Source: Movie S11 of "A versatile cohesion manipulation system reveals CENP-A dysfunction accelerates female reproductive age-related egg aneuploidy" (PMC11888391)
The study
The authors made knock-in mice in which REC8, a meiotic cohesin subunit, carries an FKBP12-F36V-mClover3 tag. The small molecule dTAG-13 is designed to send FKBP12-F36V-tagged proteins for degradation. They use this to manipulate chromosome cohesion in eggs from young mice and follow the chromosomes live.

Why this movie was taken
It is the dTAG-13-only condition in a set that also has DMSO, Cytochalasin D (disrupts F-actin) and both drugs together. It shows one metaphase II-arrested REC8-FKBP12-F36V-mClover3 egg, matured in vitro. Single panel, grey: H2B-mScarlet, marking chromatin. Confocal time-lapse at 37°C, one frame every 6 min, 51 frames; printed clock 0 to 300 min, with 0 the start of imaging. Scale bar 10 µm.

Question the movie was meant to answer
How do the arrangement and positions of the chromosomes behave over time in an egg treated with dTAG-13 alone?

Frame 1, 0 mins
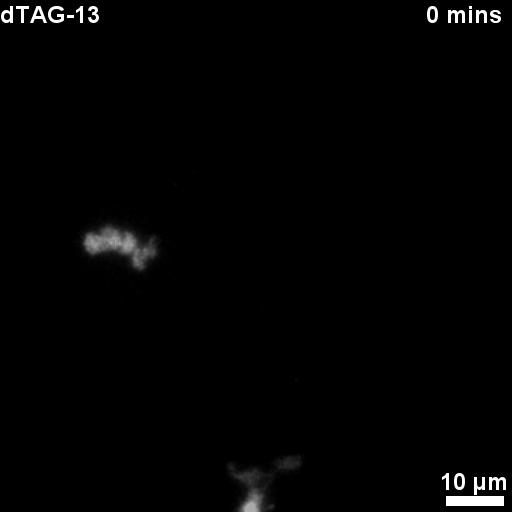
This mouse egg is arrested at metaphase II, with the spindle pulling on chromosomes that cannot yet divide. Each chromosome is a pair of sister chromatids, normally joined near the centromeres by cohesin containing REC8. Sister kinetochores attach to microtubules from opposite poles, and cohesin resists the pull, creating the tension that stabilises attachment and keeps pairs at the equator. Until fertilisation, EMI2 holds the APC/C in check, so securin and cyclin B keep separase from cutting REC8. dTAG-13 should bypass that control by bringing tagged REC8 to the cereblon ubiquitin ligase for proteasomal destruction. The test is what chromatids do when their linkage fails while the egg remains arrested; F-actin is left intact here, for comparison with the Cytochalasin D conditions.

H2B-mScarlet shows the chromosomes still gathered in a plate about 12 µm long, seen roughly edge-on and slightly bowed. A smaller cluster at one end is out of line, so alignment is already imperfect, but single chromatids cannot be resolved. This could be early cohesion loss, or simply a tilted or uneven plate; the time of drug addition is not given. The separate, irregular chromatin almost 50 µm away is probably from the first polar body, though a neighbouring cell is possible.

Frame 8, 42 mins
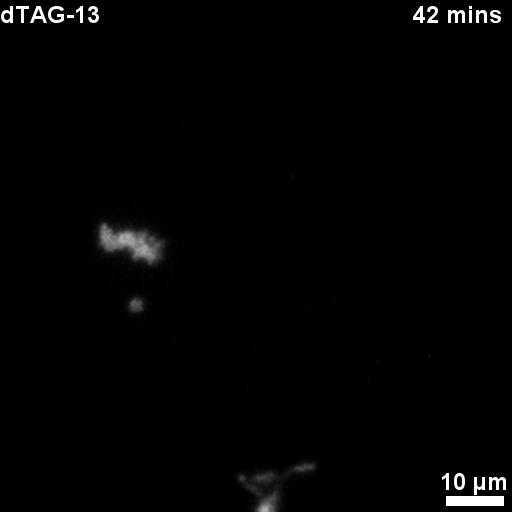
A small chromosome body has left the plate and moved toward one spindle pole, while the remaining chromatin still forms a plate. It comes from the misaligned cluster noted at the start: H2B-mScarlet shows a knob hanging from that end, which separates by 24 min, moves fastest between 30 and 36 min (roughly 0.5 µm/min), and ends about 10 µm away. Travel nearly perpendicular to the plate suggests transport along the spindle axis by kinetochore microtubules.

This is not synchronous anaphase, in which separase would release all the sisters together. More probably, one chromatid has lost its REC8 linkage, leaving nothing to oppose poleward pull. However, no partner completes an exit on the opposite side, and the body could be an unsplit chromosome attached to one pole.

At 12 min a body of similar size stands almost free at the other end of the plate, on the opposite face, and is back in the plate by 18 min; a smaller mid-plate bump also comes and goes. So a chromosome can stray and be recovered within minutes. Most are still held near the equator, perhaps by residual cohesion or by balanced, changing attachments.

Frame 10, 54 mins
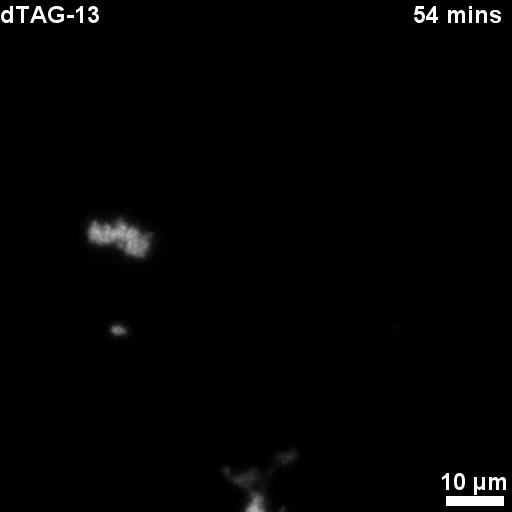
The detached chromatin body keeps travelling away from the equator, with only slight slowing, and is probably near or beyond a spindle pole. H2B-mScarlet shows its distance from the plate centre growing from about 10.5 to 14 µm by 48 min (roughly 0.5 µm/min, as fast as before), then to about 16 µm by 54 min (roughly 0.4 µm/min). Control mouse metaphase II spindles averaged about 25 µm in one study, with wide variation (PMC8595018), so a pole would be expected about 12 µm from the equator, and the end of the microtubule track is probably close. Because the spindle is unlabelled, the body could instead now be carried by cytoplasmic or F-actin-driven flow, and motion in depth may affect these distances.

The main plate stays together, about 11 µm long. A protrusion at the end farther from the original misaligned cluster persists at 48 min and is drawn back by 54 min, supporting continued local realignment. With no partner visible on the opposite side, an unsplit chromosome remains possible; cohesion loss elsewhere cannot be judged from chromatin alone.

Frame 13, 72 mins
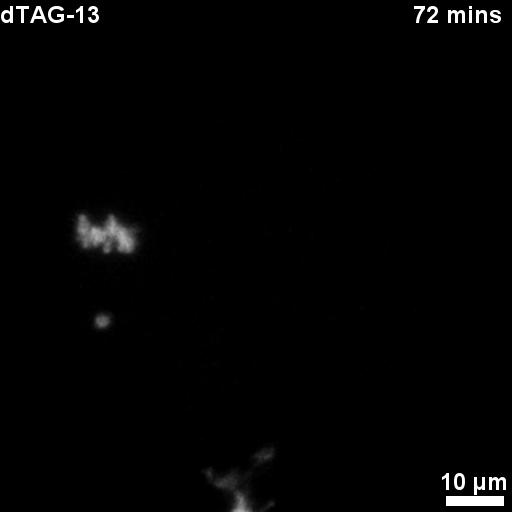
The detached chromatin has stopped moving poleward and is now held roughly where it arrived. It stays about 16 µm from the plate centre through 66 min, then lies nearer 15 µm at 72 min. A chromatid parked near a spindle pole would fit this, and the stop weakens the earlier idea of continuing outward flow. The slight return could be a small kinetochore oscillation or plate movement; the common sideways drift of all the chromatin is probably the whole egg shifting. The body also looks rounder, probably from turning.

The plate outline is restless: H2B-mScarlet shows two projections extending 2–3 µm from the face away from the body by 60 min, partly retracting by 66 min and prominent again at 72 min. Smaller bumps sit on the opposite face. Kinetochores are probably pulling chromosomes back and forth along the spindle axis. Projections of this size also come and go in the DMSO egg of the same set, so they are not evidence that cohesion has weakened. What sets this egg apart so far is the body that left. No second body has followed, so most chromosomes remain near the equator.

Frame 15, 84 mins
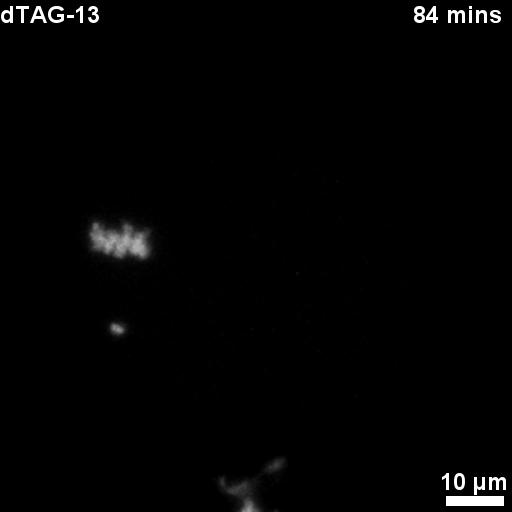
The egg is holding a partial alignment: the spindle keeps most chromosomes at the equator while the escaped body stays near one pole. H2B-mScarlet shows that body about 15 µm from the plate centre at 72, 78 and 84 min, so the slight return seen earlier has not become a journey back. The plate, the body and the probable polar body chromatin all shift the same way, the plate by about 2.5 µm, supporting movement of the whole egg.

The two long projections on the face away from the body shorten by 78 min and remain as stubs at 84 min, as the gaps between them fill in. Kinetochore microtubules are probably drawing these chromosomes back, an oscillation that the DMSO egg also shows, so it says little about how much cohesion is left.

The body changes from round to a small rod with a hint of two lobes, probably by turning. Two lobes could mean a still-paired chromosome. Mouse chromosomes are telocentric, with no obvious short arm (PMC8486315), so in a lone chromatid they would have to come from its one long arm bending or lying obliquely.

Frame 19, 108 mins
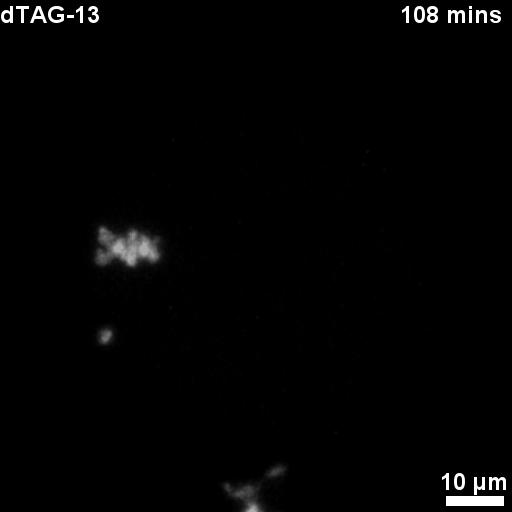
The chromosomes at one end of the plate are losing their equatorial order, with chromatin now displaced towards both poles. By 102 min, H2B-mScarlet shows a round body about 2 µm wide detached from that end, on the face towards the escaped body, while a lobe at the same end points the opposite way. Their centres are about 4 µm apart. At 108 min both persist as a fork, with the round body touching the plate again. This could be a sister pair coming apart as REC8 is lost, the two-sided pattern missing from the first escape, but two different chromosomes straying would look the same. The DMSO egg also shows paired lobes about 4 µm apart at a plate end, so the fork itself can be normal bioriented chromosomes seen side-on; only the brief full detachment goes beyond that egg. A projection at the other end grows through 102 min and then retracts, so some chromosomes are still being recovered.

The escaped body stays about 15–17 µm from the plate but slides some 3–4 µm sideways relative to it. The plate barely tilts, so spindle rotation alone is unlikely. "Held" was therefore too strong: the body is probably loosely tethered around a pole, or carried by local cytoplasmic flow.

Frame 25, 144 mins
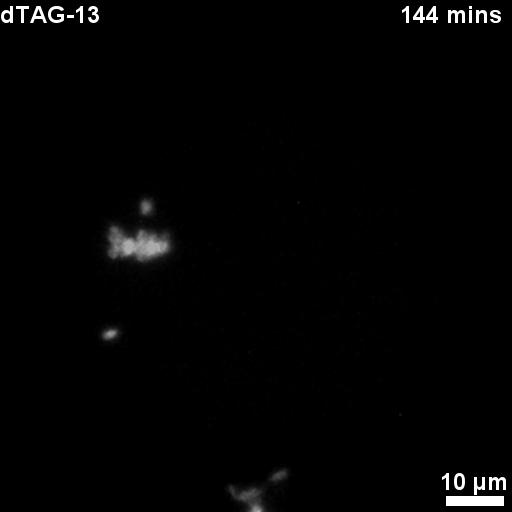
A second chromatin body has now left the plate, this time toward the opposite pole, so chromosomes are being lost piecemeal in both directions. H2B-mScarlet shows it rising from a mid-plate stub by 114 min, stalling nearly 4 µm from the plate midline from 120 to 132 min, then detaching and reaching almost 7 µm by 144 min. The stall followed by release suggests that a restraint gave way, letting kinetochore microtubules pull it poleward. The restraint could be residual cohesion or a merotelic attachment, or spindle F-actin, which in earlier work slowed the poleward movement of separated chromatids (PMC9858517); this movie cannot tell them apart. At about 0.2–0.3 µm/min it moves more slowly than the first escapee.

Its position and delay give no evidence that it is the first body's sister, and an unsplit, mono-oriented chromosome remains possible. The fork at the plate's end closes, reopens at 138 min and partly closes again, so those chromosomes probably remain tethered or oscillate between poles rather than having separated for good. The first body reaches about 17 µm, then returns to about 15–16 µm while turning, still without rejoining the plate.

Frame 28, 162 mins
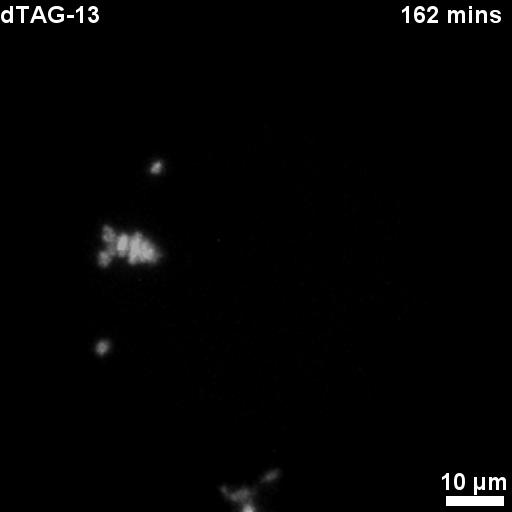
The spindle is now pulling the second chromatin body hard toward its pole, so one escapee sits on each side of a plate that is still mostly equatorial. H2B-mScarlet shows this body creeping from about 7 to 8 µm from the plate by 150 min, then speeding up to between 0.5 and 0.6 µm/min and reaching between 14 and 15 µm. That matches the first body's peak rate, so the earlier contrast between a fast and a slow escapee no longer holds. Similar speeds suggest the same kinetochore-microtubule transport once restraint is gone, although sister identity remains unproven.

The first body drifts out to about 18 µm, slightly beyond its earlier range. The fork persists, its lobes about 4 µm apart at 150 min, slightly closer at 156 min and about 4 µm apart again at 162 min, with fainter chromatin between them. They may be sisters under opposing pull, or separate chromosomes. The plate now resolves into short columns along the spindle axis with gaps between. The DMSO egg shows the same columns, so they are probably chromosomes lying side by side with sisters pulled toward opposite poles, and are a sign of kept biorientation more than of failing alignment. There is still no synchronous anaphase.

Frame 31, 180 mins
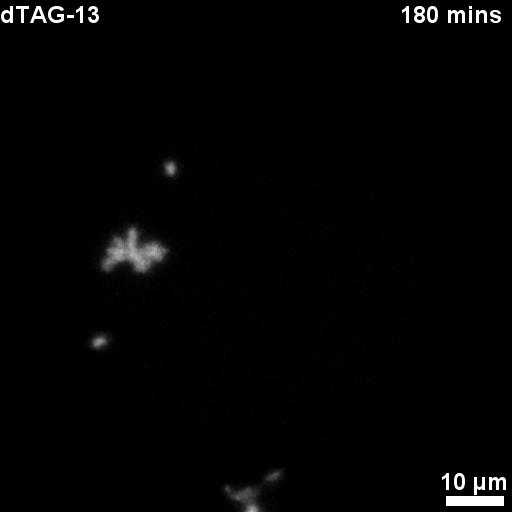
The spindle has stopped carrying the second chromatin body outward, at least for now, and the two escapees lie on opposite sides of the plate, probably near the two poles. H2B-mScarlet shows the second body between 15 and 16 µm from the plate centre from 168 to 180 min, while the first eases from about 17.5 to 16.5 µm. Similar stopping distances on both sides favour kinetochores reaching the end of their tracks over a chance flow. The second body still slides about 2 µm sideways, so it too is probably loosely held around a pole.

The fork at the plate's end largely closes by 180 min, which weakens the idea of a fully separated sister pair there; those chromosomes probably still feel opposing pulls, though turning in depth could hide a gap. Meanwhile the plate buckles into a zigzag, with a mid-plate projection growing toward the second body. It reaches no farther than projections in the DMSO egg, so ordinary movement along the spindle axis could explain it, and no third body detaches.

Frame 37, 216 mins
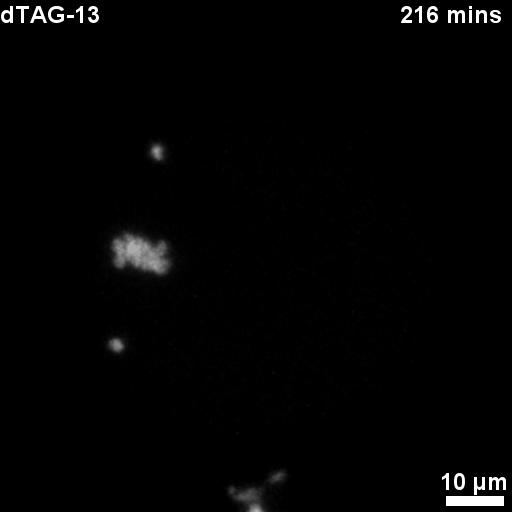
The spindle is recovering its strays, so chromosomes near the equator are still being steered back into the plate. H2B-mScarlet shows the mid-plate projection retracting by 186 min, reappearing at 192 min and gone by 198 min. A dim knob then rises from one end toward the second body, sits nearly 4 µm off the plate midline at 204 min, almost detached, and is rejoined by 210 min. Residual cohesion or merotelic attachments could allow such rescue, but a lone chromatid can be rescued too: in eggs with partly degraded REC8, about 62% of misaligned chromatids returned to the equator within 3 h, and fewer did so without F-actin (PMC9858517).

By 216 min the plate is about as long and as thick as before, with paired lobes up to about 4 µm apart at its ends. These could be sisters beginning to part, or simply bioriented chromosomes like those in the DMSO egg.

The second body moves outward again, from about 16 to 18 µm from the plate between 204 and 216 min, while the first stays near 16–17 µm. The line joining them now runs almost perpendicular to the tilted plate, supporting positions near opposite poles, though spindle elongation or flow could also explain the outward drift.

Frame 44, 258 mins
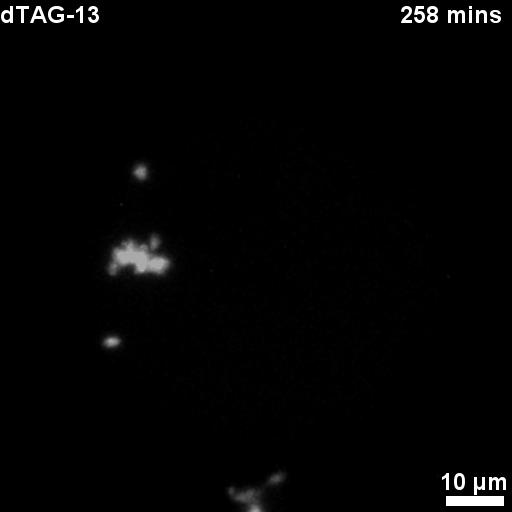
The spindle still holds most chromosomes near the equator, but some keep slipping out of line at the plate's ends. H2B-mScarlet shows one end of the plate become a separate column along the spindle axis by 222 min. At 228 min part of it sits detached, about 4 µm towards the first escapee, while chromatin on the other side stays with the plate. The stray has rejoined by 234 min, hangs out again as a knob at 240 min and is mostly absorbed by 246 min. This looks like one half of a column parting from the other, as sisters losing cohesion would. The return does not rule that out, because lone chromatids can realign as well as tethered or merotelically attached ones. By 258 min a new small body stands about 3.5 µm off the opposite face; it may be a third escapee or another stray.

The plate also kinks into two offset blocks. The two escapees draw closer, from about 34 to 30 µm apart, mainly after 228 min, while the probable polar body chromatin stays put. The outward drift was therefore reversible, perhaps through spindle shortening, slack tethering near the poles or tilting in depth.

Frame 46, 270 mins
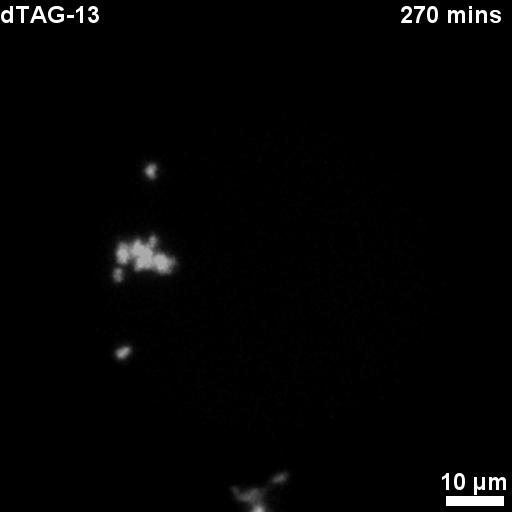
The spindle takes back one stray while losing its hold on another, so chromosomes are still being exchanged between the equator and its edges. H2B-mScarlet shows the small body on the second escapee's side almost clear of the plate at 264 min, roughly 4 µm from the local midline, then touching the plate again by 270 min. It was therefore not a third escapee at that point. Its return shows that some force still brings it back, through residual cohesion, a merotelic attachment or realignment of a lone chromatid.

At the end of the plate nearest the first escapee, a short lobe still attached at 264 min has separated by 270 min, its centre nearly 4 µm from the block beside it. That block is itself partly parted from the rest, so the plate now shows gaps between its chromosomes. The lobe may be a freed chromatid, but earlier strays at this distance rejoined.

The first escapee drifts out from about 15 to 17 µm, within its earlier range, while the second stays near 15 µm, again fitting slack tethering around the poles.

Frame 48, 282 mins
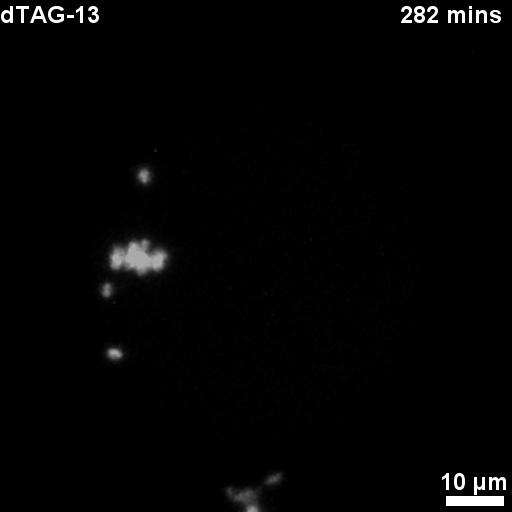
The spindle is now pulling a third chromatin body out of the plate, toward the first escapee's pole. H2B-mScarlet shows the lobe that separated at 270 min moving from nearly 4 to about 5 µm from its neighbouring block by 276 min, then to nearly 6 µm. This is farther than any stray that has rejoined in this egg. The early phase of the second body's escape was similarly slow, so a restraint such as residual cohesion, a merotelic attachment or spindle F-actin may be giving way. No matching body leaves on the opposite side. The two-lobed shape could be an unsplit chromosome, or one telocentric chromatid with its single long arm bent.

The other chromosomes become better aligned: the offset blocks line up by 282 min and the gaps narrow, so the gaps reflect a reversible rearrangement. The small stray on the other face is nearly absorbed at 276 min, then protrudes again, probably still under pull from both poles. The first two escapees stay about 17 and 14–15 µm out.

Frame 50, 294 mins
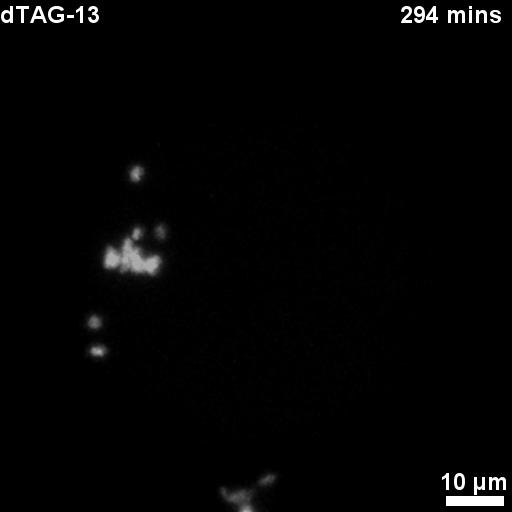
The spindle is now losing chromosomes toward both poles in quick succession, so its hold at the equator seems to be failing faster than before. H2B-mScarlet shows the third body moving from between 5 and 6 to about 7.5 µm from its neighbouring block by 288 min, then to over 11 µm by 294 min. Its speed more than doubles to roughly 0.7 µm/min, slightly above the earlier escapees' peak, which supports release of a restraint followed by kinetochore-microtubule transport. It is now about 5 µm from the first body, as expected if both head for the same pole.

On the other face, a dim body appears at the plate's opposite end by 288 min, nearly 4 µm off, and reaches almost 6 µm, beyond any stray that rejoined in this egg. The small mid-plate stray has also risen to about 4.5 µm and may still return. Departures on both sides fit chromatids freed by REC8 loss, but these bodies leave from different places, so sister pairs remain unproven. Most chromosomes are still at the equator.

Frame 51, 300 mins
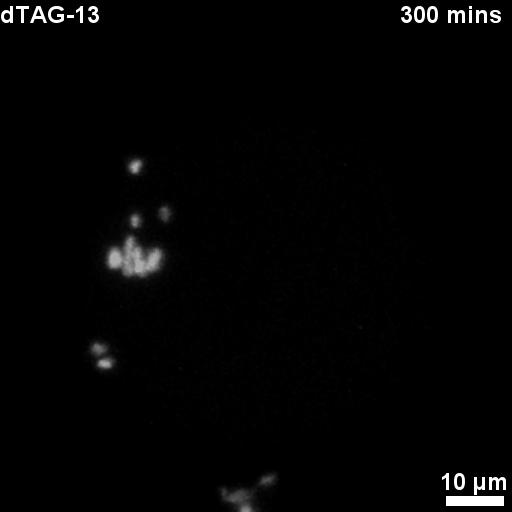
The spindle is now losing chromosomes toward both poles at once, and none of the bodies now clear of the plate has been recovered. H2B-mScarlet shows the third body reaching nearly 16 µm from its original block, still at about 0.7 µm/min, and closing to within 3 µm of the first, so both probably converge on one pole. On the other face, the dim body moves from almost 6 to about 8 µm off the plate, while the mid-plate stray, which I thought might return, clears the plate and reaches nearly 7 µm. Two bodies now lie on one side and three on the other. The two parked bodies also move outward, the first to between 18 and 19 µm, its farthest yet, and the second to about 16 µm, so they are about 34 µm apart instead of 31. Spindle lengthening or tilting could therefore add to all these speeds.

Such scattered release fits REC8 linkage failing chromosome by chromosome without synchronous anaphase. In the DMSO egg of the same set no chromatin leaves the plate in 300 min, which supports a role for dTAG-13, although one egg of each kind is thin evidence. Sister identity and REC8 loss are not shown directly, and unsplit chromosomes remain possible. Most chromatin is still at the equator, probably held by residual cohesion, merotelic attachment or continued realignment.

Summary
In this metaphase II egg, sister kinetochores should be pulled toward opposite poles while REC8 cohesin holds the pairs at the equator. EMI2 normally keeps separase inactive, and dTAG-13 is meant to remove tagged REC8 without it. The spindle loses chromosomes one at a time. At 0 min H2B-mScarlet shows a plate with one misaligned end. A first body leaves by 24 min and stops about 16 µm away by 60 min. A second leaves toward the opposite pole at 138–144 min, after stalling near 4 µm, and reaches about 15 µm by 168 min. Meanwhile other strays leave the plate edge and return (around 12–18, 102–108, 204–210 and 228–246 min), so alignment is still being corrected. From 270 min losses quicken: a third body joins the first, and two more move 7–8 µm off the other face by 300 min. Most chromatin stays equatorial. Synchronous anaphase never occurs.

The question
This movie answers the descriptive question clearly for one egg. The plate persists for 300 min, while individual bodies leave at different times and toward both poles. The key frames are 0 min (plate), 84 min (one escapee), 162 min (one on each side), 270 min (a third body separating) and 300 min (two bodies on one side, three on the other). The DMSO egg helps to read it: its plate sheds nothing in 300 min, yet it too shows projections, end forks and short columns along the spindle axis. Detachment is therefore the telling change, and an irregular plate is not. The cause is answered only partly. Scattered departures fit chromatids freed by REC8 loss, but REC8, kinetochores and microtubules are not shown, sisters are not identified, and some misalignment predates imaging. With Cytochalasin D alone a body also leaves, and with both drugs about four are off the plate by 60 min, against one here. That agrees with F-actin restraining separated chromatids (PMC9858517), but each condition is a single egg.

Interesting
Strays about 4 µm off the plate either return or escape, and none beyond about 6 µm returns in this egg. This is probably not a fixed limit: in the other dTAG-13 egg a body 8–9 µm out rejoins the plate, and lone chromatids often realign in eggs with partly degraded REC8 (PMC9858517). Return therefore does not prove residual cohesion or merotely. I am fairly sure of the pattern here and unsure of the cause. Kinetochore and microtubule labels, with tracking in depth, would test it.

Escapees park about 14–18 µm out on both sides, slide sideways and are never brought back. Control spindles in another study averaged about 25 µm (PMC8595018), so the escapees lie at or beyond the expected poles. They may be loosely tethered there, with too little plus-end-directed transport to return them. I am fairly sure that they park, less so why. Pole markers and CENP-E inhibition, in eggs with and without Cytochalasin D, could separate tethering, transport and actin flow.

Three bodies leave after about 258 min, against two before. Declining cohesin or weakening spindle function could accelerate loss, but so few events could cluster by chance. In the last 6 min the two parked bodies also spread from 31 to 34 µm apart, so a lengthening or tilting spindle may add to the late movement. Longer recordings of many eggs, with mClover3 intensity and spindle poles tracked, would tell.

